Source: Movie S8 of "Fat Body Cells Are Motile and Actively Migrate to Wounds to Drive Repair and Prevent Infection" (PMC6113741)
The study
The authors use a laser to make small epithelial wounds in living Drosophila pupae (about 16-18 h after puparium formation, typically in the ventral thorax) and film what fat body cells, the fly equivalent of vertebrate adipocytes, do afterwards.

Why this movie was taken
It shows two cell types in different colours in one wounded pupa. Genotype: c564-Gal4+UAS-GFP+srp>mCherry+Ubq>Histone-RFP. Green (GFP) is the fat body cell, a giant cell; red cell bodies (mCherry) are hemocytes, the fly macrophages, which are much smaller; the small red nuclei (Histone-RFP) are mainly epithelial, though this marker is not specific to the epithelium. Bright, condensed red nuclei mark damaged epithelial cells in the wound area. Left: Z-stack projection. Right: side (Z plane) view of the tissue depth, with the epithelial nuclei as the upper layer. The clock (h:min:s) runs from 00:04:00 to 02:10:30, about 30 s per frame. Scale bars 20 µm.

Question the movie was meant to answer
How do hemocytes and fat body cells behave around a wound, when, and do they affect each other's position?

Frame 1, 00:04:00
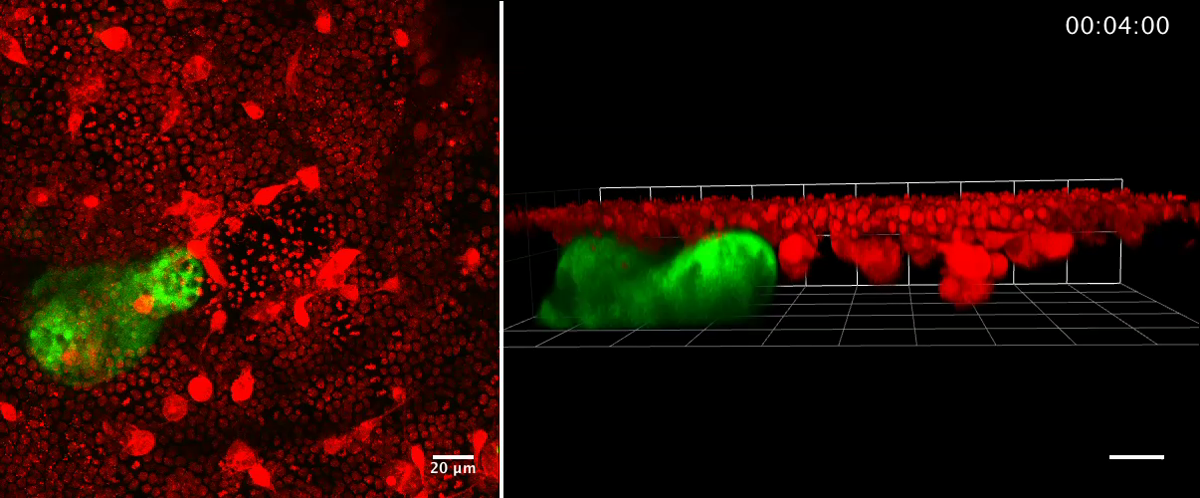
The pupal epithelium is a single-layered barrier over the hemolymph-filled body cavity, where two cell types of very different size live: hemocytes, the motile macrophages that clear debris and microbes, and giant fat body cells, which store lipid, regulate metabolism and secrete antimicrobial peptides. A laser wound kills a patch of epithelium, and dying cells release damage signals; in fly tissues, hydrogen peroxide and other cues help draw hemocytes in. The experiment asks whether the fat body cell also comes to the wound, in what order the two arrive, and whether one displaces the other.

The wound is fresh: damaged epithelial cells have condensed their chromatin into small, bright, widely spaced nuclei, while the surrounding epithelium keeps larger, dimmer, closely packed ones. Hemocytes already sit along the rim, several of them elongated, but the wound centre is largely free of them; rounder hemocytes lie farther away. One frame cannot separate recruited cells from those that happened to be there. The fat body cell lies just under the epithelium, with one lobe touching the wound margin beside elongated hemocytes. Round GFP-free spaces in it are probably lipid droplets. It does not yet cover the wound, and whether it is moving cannot be judged yet.

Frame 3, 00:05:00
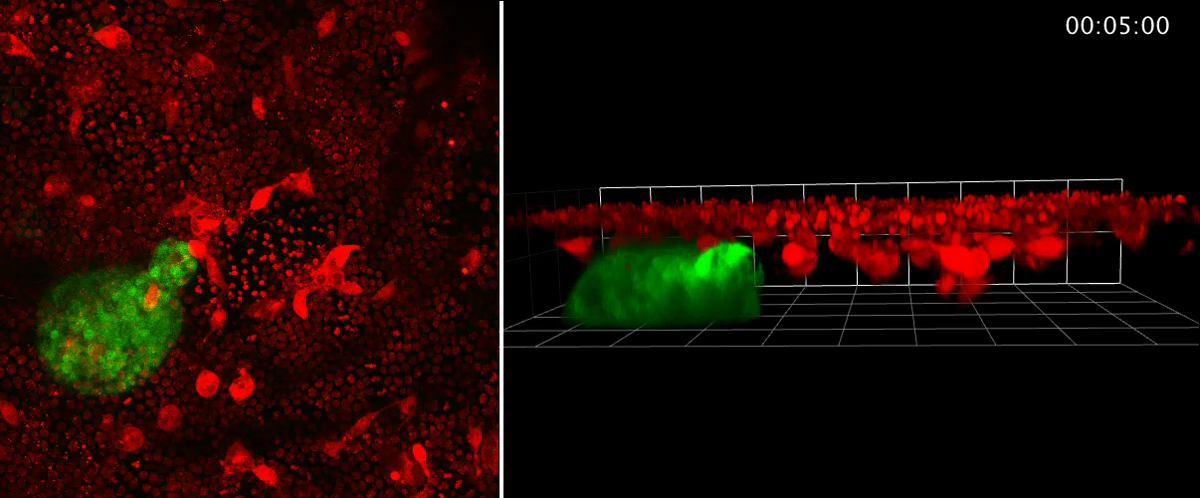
The fat body cell is actively changing shape within a single minute, while the hemocytes around it hardly move. Its main body has rounded up, and the lobe at the wound margin has shrunk to a small knob joined by a narrower neck. The rear edge has come several micrometres toward the wound, but the tip has not advanced and has even drawn back slightly, so this is not yet clear migration into the wound. In side view the cell is more compact and parts of it have dropped away from the epithelium.

Contraction of cortical actomyosin, squeezing cytoplasm from the lobe into the body, would probably explain such fast reshaping; passive displacement by hemolymph flow or body movement is less likely, since neighbouring hemocytes stay put, but not excluded.

The hemocytes keep their rim positions, and one still abuts the knob's tip. That contact could impede the cell, but nothing yet shows that it does.

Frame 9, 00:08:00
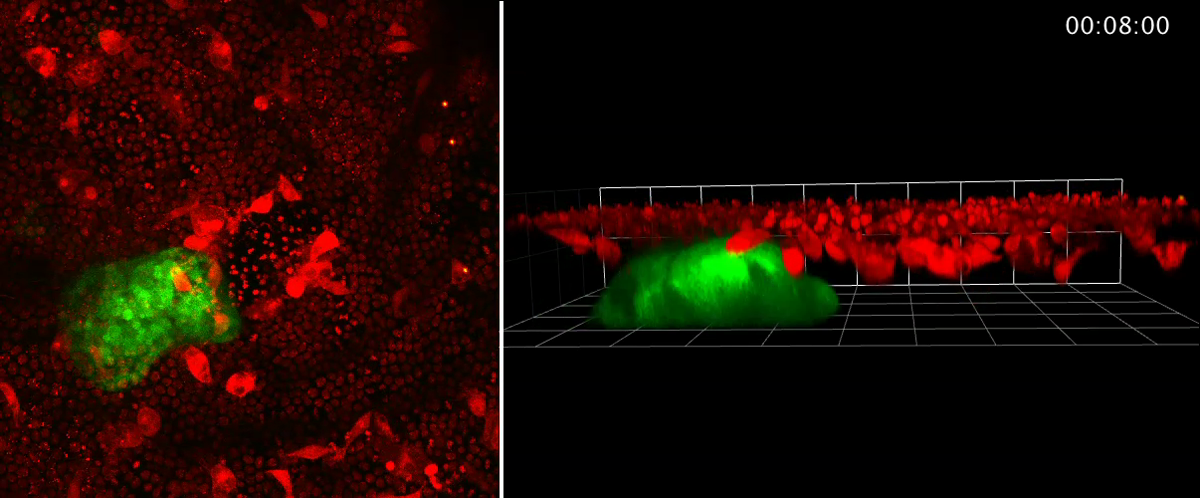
The fat body cell has begun to move toward the wound. Its rear has advanced along with its front, so this is net displacement and not just the reshaping seen earlier. The cell first took the knob back into its body and briefly bulged at its lower flank, away from the wound. A broad lobe then pushed out toward the wound margin, mostly in the last minute.

Shifting bulges followed by whole-body advance suggest actomyosin contraction driving cytoplasm forward. In side view the new lobe extends deep in the body cavity, below the hemocyte layer, so the cell is probably not crawling on the epithelium. Flow could still contribute, and contacts below the imaged depth are not visible.

Most rim hemocytes hold their places, so the fat body cell has not cleared them away. One hemocyte, lying between it and the epithelium, has shifted woundward with it, either carried along or migrating itself. Another near its flank has changed from round to elongated.

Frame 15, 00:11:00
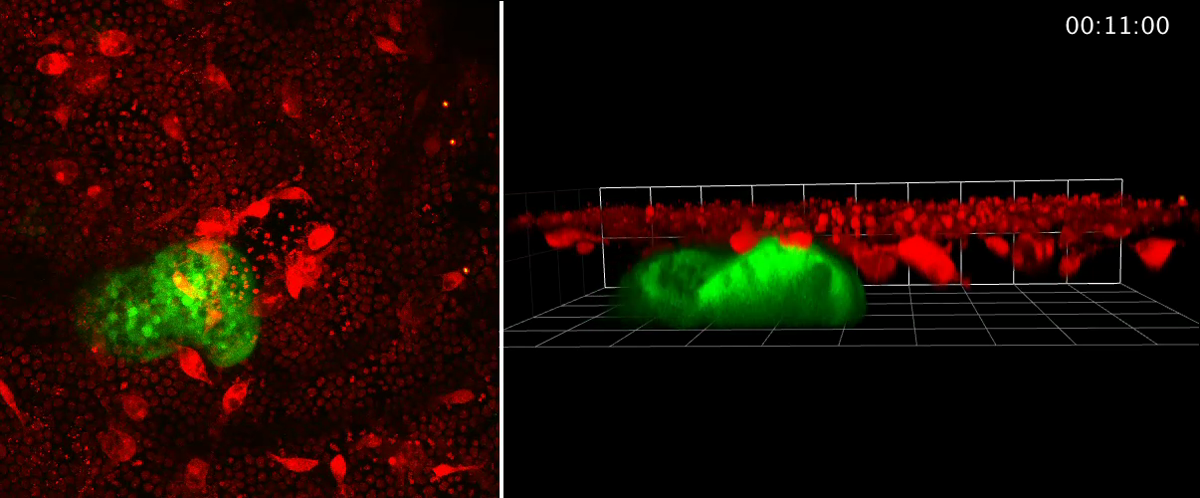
The fat body cell advances in steps, front first and rear second. Until about 00:09:30 its front edge stalls while the front half swells upward into a dome just under the epithelium. The front then surges over the wound margin, and only in the last minute does the rear follow, leaving a waist between a rounded rear body and a large front lobe.

This order suggests a travelling contraction: cortical actomyosin probably narrows the cell behind the front lobe and squeezes cytoplasm into it. Steady flow alone would not easily produce it. The dome's closeness to the epithelium means bracing or adhesion there is possible, so the earlier argument against crawling is weaker.

The cell also affects hemocyte position: one that hung deep at its front now lies squeezed between the dome and the epithelium, probably pushed up by the swelling. The hemocyte at its lower flank holds its place at the waist while the lobe moves past. Hemocytes on the opposite rim remain, and most of the wound is still uncovered.

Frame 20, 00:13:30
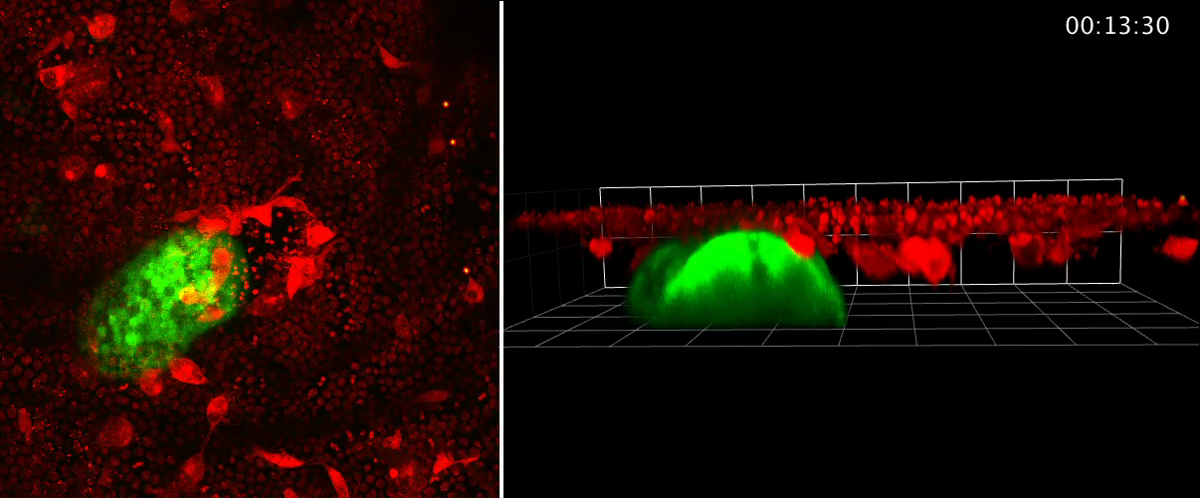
The fat body cell gives back part of its last advance and reorganises, so it is not moving forward with every cycle. Until about 00:12:30 it withdraws the broad lobe that had bulged along the wound margin, and the waist disappears. Its body fills out into a smooth oval whose long axis now points toward the wound. From about 00:13:00 the front creeps forward again, while the rear ends only slightly ahead of where it began.

The dome rises as the lobe shrinks, pressing up against the epithelium. Cytoplasm therefore probably flows back from the lobe into the body as cortical contraction shifts or relaxes, perhaps reloading for another push. A directional hemolymph current would not readily explain this sequence.

The growing dome carries or pushes one hemocyte onto its wound-facing shoulder, where it stays wedged beneath the epithelium. Hemocytes still overlap the cell's front and occupy the far rim. They may hinder its advance, but the withdrawal alone does not show that. Most of the wound remains uncovered.

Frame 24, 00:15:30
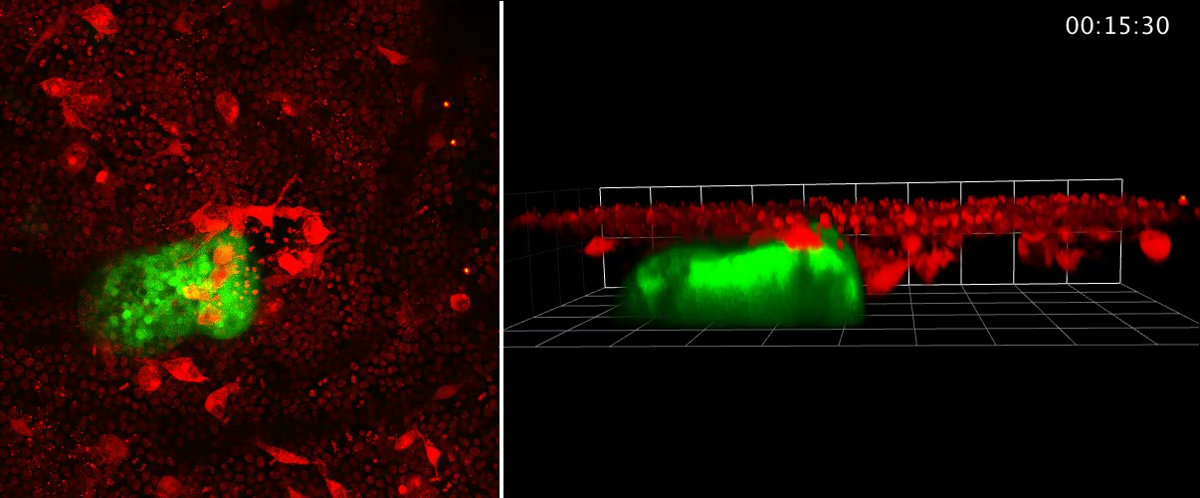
The fat body cell starts another push, again front first. From 00:13:30 to about 00:14:30 the front surges and a broad lobe bulges along the wound margin, with a notch behind it on the lower flank. The front then nearly stalls, and the rear has made no clear forward progress, so the cell has mainly lengthened.

In side view the dome over the body sinks while the front steepens and rises, so cytoplasm has probably been shifted forward, as expected if cortical contraction squeezes the body behind the lobe. From about 00:15:00 a thin, GFP-dim part of the front reaches up among the epithelial nuclei. This may be the first close contact with the wound, although nuclei at other depths may overlap it in this view.

The hemocyte on the shoulder stays almost in place and flattens as the cell slides beneath it, so it is not simply carried along. The gap to the deeper hemocytes ahead has closed; one now stretches down the cell's front. They could be bracing or blocking it, but neither is shown.

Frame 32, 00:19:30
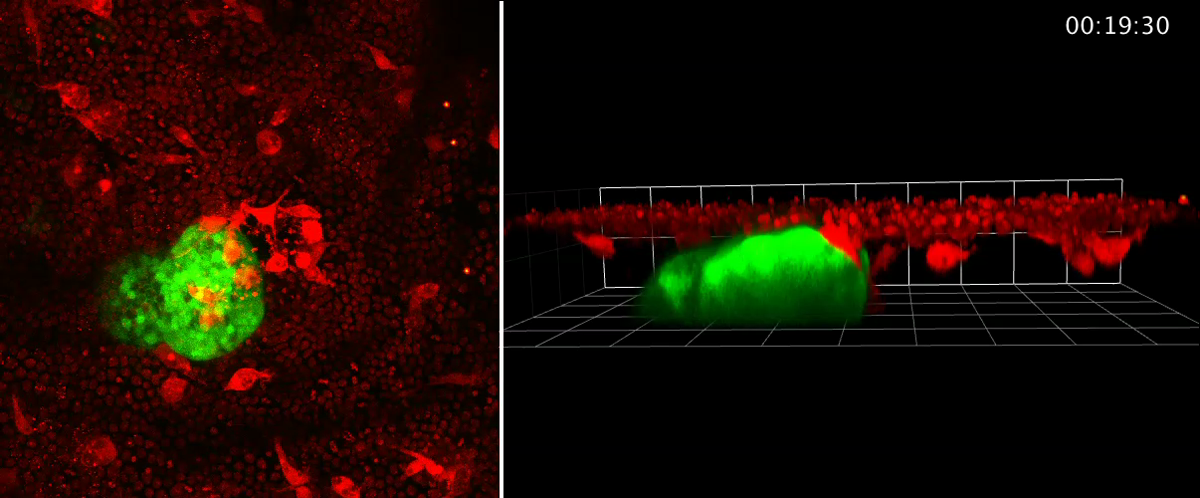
The fat body cell completes another cycle: the front surges and falls back, while the rear keeps its gain. By 00:16:00 a waist pinches the cell behind a lobe at the wound margin; by 00:17:00 the front has shot toward the wound and the rear has followed part of the way. The front then gives back nearly all of that advance as the lobe widens sideways and its dome rises against the epithelium, leaving a shorter cell with most of its bulk ahead of the waist.

A constriction travelling rearward would explain this, probably cortical actomyosin moving cytoplasm into the lobe. The slippage suggests weak anchorage. The GFP-dim projection among the epithelial nuclei was gone by 00:16:00, so the possible wound contact noted earlier was not sustained.

The surge takes the space of the deep hemocyte at the front, so that hemocyte did not stop it. It briefly covers well over half of the wound; after the retreat about half is covered. In the open part hemocytes do more than hold the rim: one moves several micrometres off the far rim into the wound, and others reach protrusions inward among the condensed puncta, as macrophages seeking debris would. Uptake is not shown.

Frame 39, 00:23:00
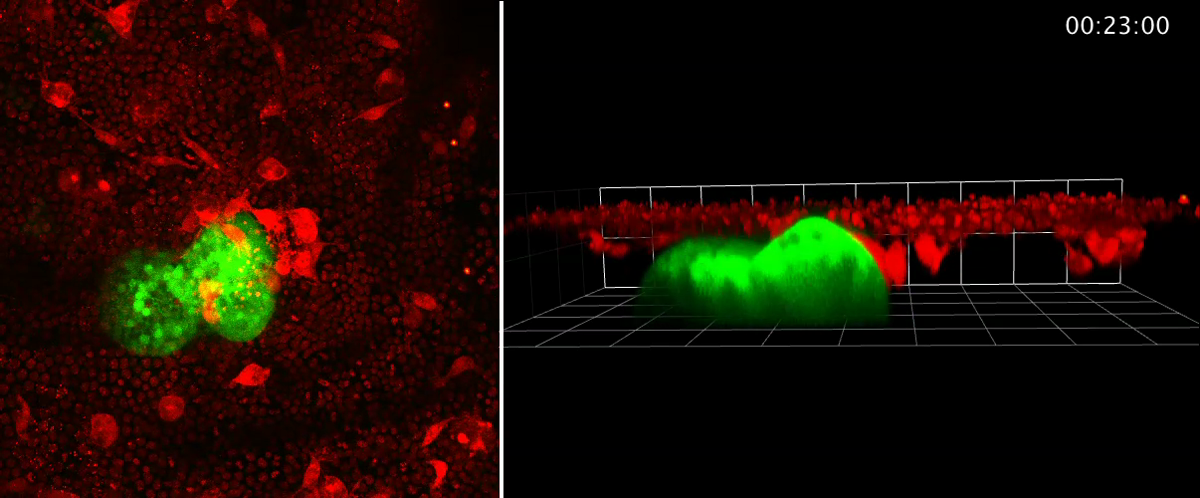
The fat body cell finishes one contraction cycle and begins another, with a small net gain at its front and none at its rear. The old waist runs out toward the tail, leaving only a small rear remnant at 00:20:00. This fits the rearward-travelling constriction proposed earlier, probably driven by cortical actomyosin. By 00:21:00 a dim foot has shot forward deep in the body cavity, beneath the leading hemocyte, so this push did not need to start at the epithelium. The front then gives back about half of that advance and the rear slips backward. From 00:22:00 a smooth bulge swells on the lower flank and a new waist deepens, splitting the cell into two lobes while the front dome sharpens.

The front lobe now lies under roughly two thirds of the wound, although sealing is not shown. Hemocytes meanwhile invade what is left open. A hemocyte inside the wound, joined to the rim by a thin straight process from about 00:20:00 to 00:22:00, is soon surrounded by others, and by 00:23:00 bright hemocytes fill almost half of the uncovered area, packed among condensed puncta. They probably migrate in after debris, while the advancing fat body cell crowds them into a shrinking space.

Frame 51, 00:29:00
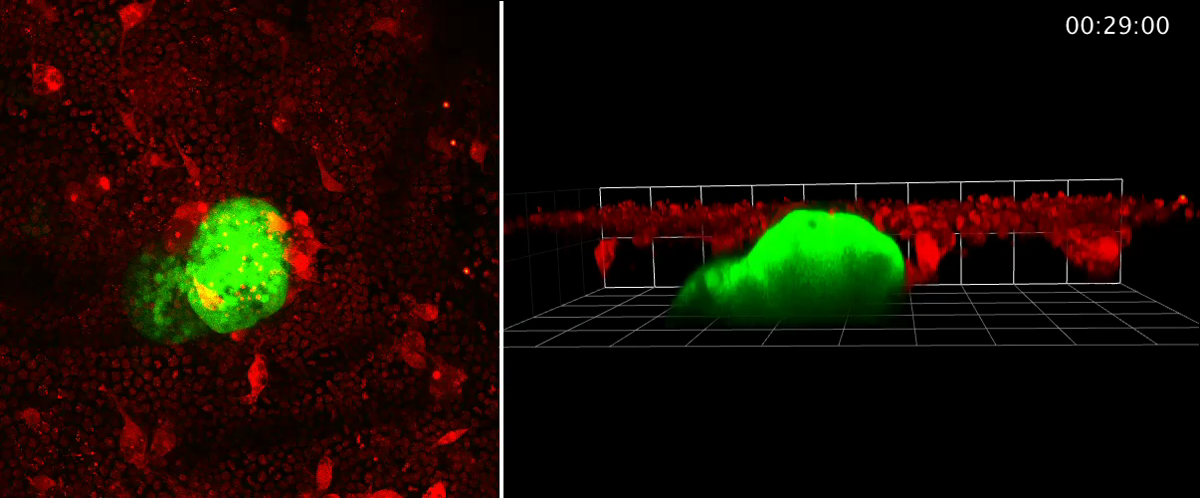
The fat body cell now moves most of its cytoplasm into the front lobe and spreads it under the epithelium at the wound. At about 00:25:00 a deep foot shoots forward beneath the leading hemocytes, but it is gone a minute later, so this push alone gave no lasting gain. The front lobe then swells sideways along the wound, and from 00:27:00 its pointed dome flattens into a broad cap against the epithelium. By 00:29:00 the rear lobe is small and dim. Net progress is larger at the rear than at the front.

Contraction at the rear and waist, probably by cortical actomyosin, would explain this transfer. The flat cap suggests close apposition and perhaps adhesion, but not yet a seal.

The swelling lobe takes over space that hemocytes occupied. They now hug its outer edge or lie thinned over its surface, probably pushed aside or squeezed against the epithelium. The hemocyte at the waist stays lodged there, so displacement is selective. Condensed puncta overlapping the lobe are probably wound nuclei or debris above it.

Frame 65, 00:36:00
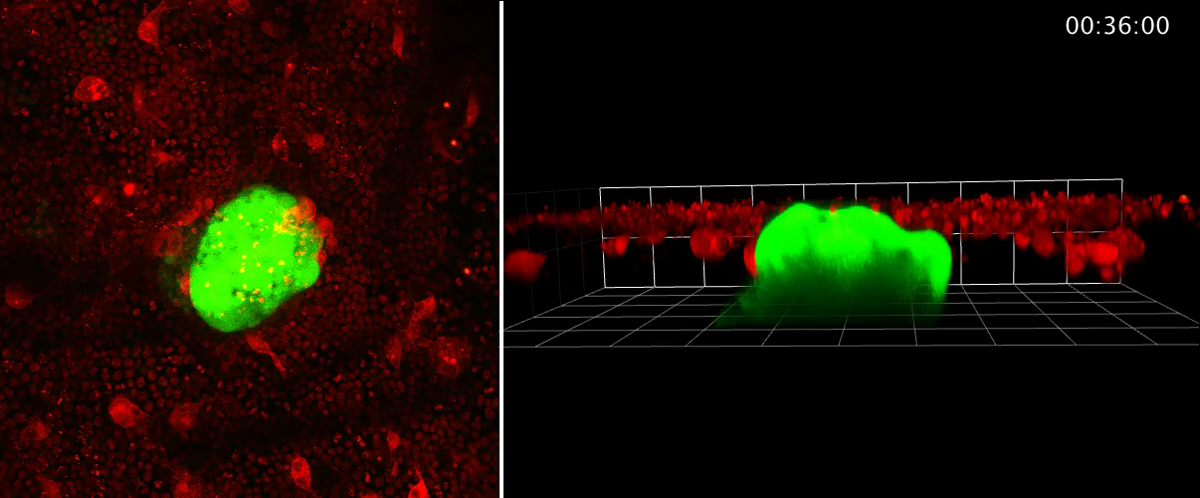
The fat body cell finishes bringing its bulk to the wound and now behaves more like a settled cell than a travelling one. The rear lobe drains until only a dim remnant is left deep behind the body. The cap no longer slips back with each cycle but widens against the epithelium, by roughly half, until the cell underlies nearly the whole wound. Bulges keep swelling around it, including a deep knob that pushes out at the front at 00:32:30, widens, flattens and then bulges again. Cortical contraction therefore probably continues while adhesion or wedging holds the cap. A tight seal is still not shown.

As the cap widens, most condensed puncta over it drift outward from its centre, typically by 1-2 µm and a few by 5-8 µm, while the surrounding epithelial nuclei show no such drift. The spreading cell is probably pushing wound nuclei and debris aside.

The front knob takes the space of a deep hemocyte, and the far-rim hemocytes are driven almost entirely out of the original wound area, hugging the displaced edge. The former waist hemocyte lies pressed against the cell's rear flank, probably as the body filled out around it. One distant hemocyte moves closer to the wound, but this alone does not establish recruitment.

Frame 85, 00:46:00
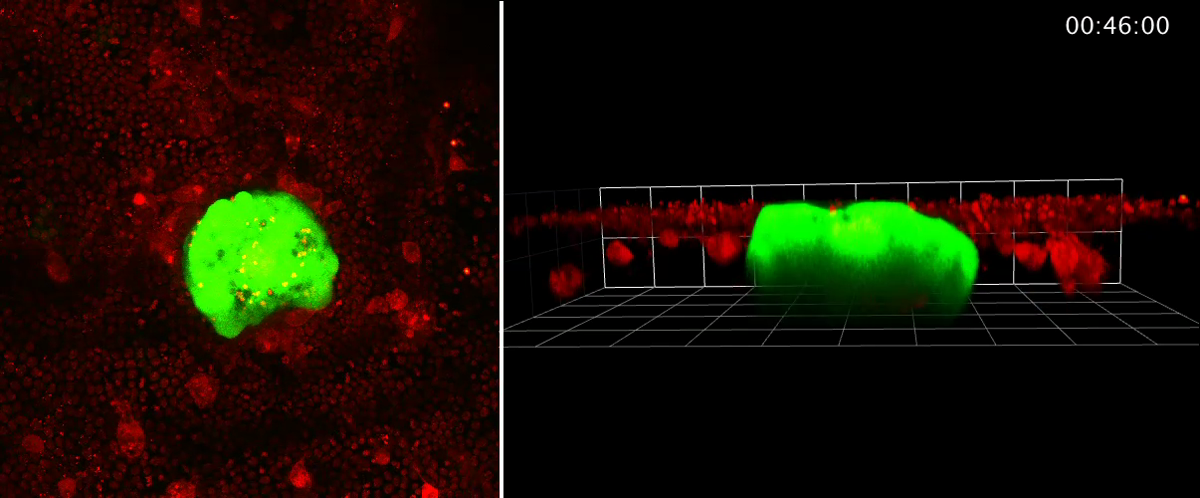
The fat body cell stops travelling and spreads over the wound. It first sends one more deep bulge out at its front at about 00:37:30, then rounds up. By 00:41:00 the dim rear remnant has gone, probably drawn into the body. From 00:42:30 the cap stays broad and flat against the epithelium, and the dips between its earlier domes have largely filled. By 00:46:00 large lobes have given way to several small knobs around the edge. Local cortical blebbing or actin-based protrusions would explain these; the frames cannot distinguish them. The stable position points to adhesion or wedging, but a tight seal is still not shown.

The spreading cell rearranges the wound debris. About a quarter of the tracked condensed puncta are carried outward by more than 5 µm, some by 10-14 µm, and several end up along the cell's advancing edge, while few nuclei outside it move that far. The puncta left inside form a loose ring around a central glow, probably the fat body cell's nucleus. This looks like debris swept toward the margin; uptake is not shown.

Hemocytes lose the far rim. Until about 00:40:00 one still reaches a thin loop of membrane over the cap into the wound; it is then drawn out, and by 00:43:00 the group lies rounded or flattened outside the edge. The rear-flank hemocyte is no longer visible, probably covered. Others spread along the lower edge.

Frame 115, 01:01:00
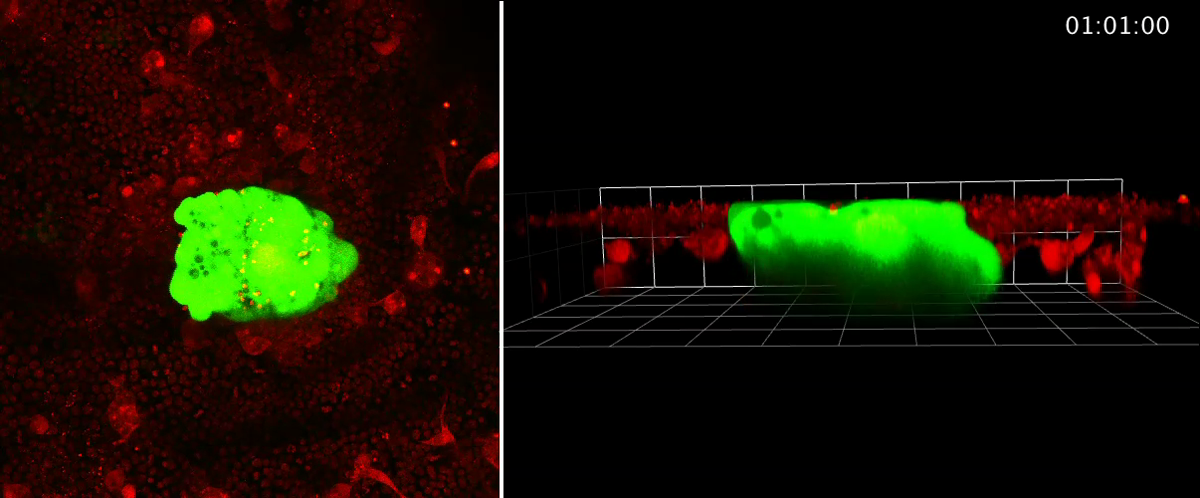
The fat body cell stays on the wound and widens its contact, spreading instead of travelling. Its cap extends outward on both sides until, by 01:01:00, a long, nearly level face lies against the epithelium, so adhesion now looks more likely than simple wedging. A tight seal is still not shown.

The margin remains active: a broad bulge at 00:48:30 merges back by 00:51:00, and a deep lobe at 00:56:00 is gone by 00:58:30. A new deep knob appears at 01:01:00. Cortical contraction therefore probably continues without moving the cell. The glow at its centre is probably its own histone-RFP-labelled nucleus, parked beneath the wound, while more GFP-free spaces, probably lipid droplets, appear in one widening lobe.

Condensed puncta near the nucleus now hardly move, but several near the widening edge are carried outward by 6-12 µm, and others sit in notches between marginal knobs. The outward clearing seen during the earlier spreading therefore continues only where the margin still advances, as expected if the expanding cell pushes the debris.

Hemocytes stay flattened along the lower edge, close to where such debris would arrive. A cluster farther out loosens into separate, elongated cells, so they still move independently, but none visibly regains the covered wound.

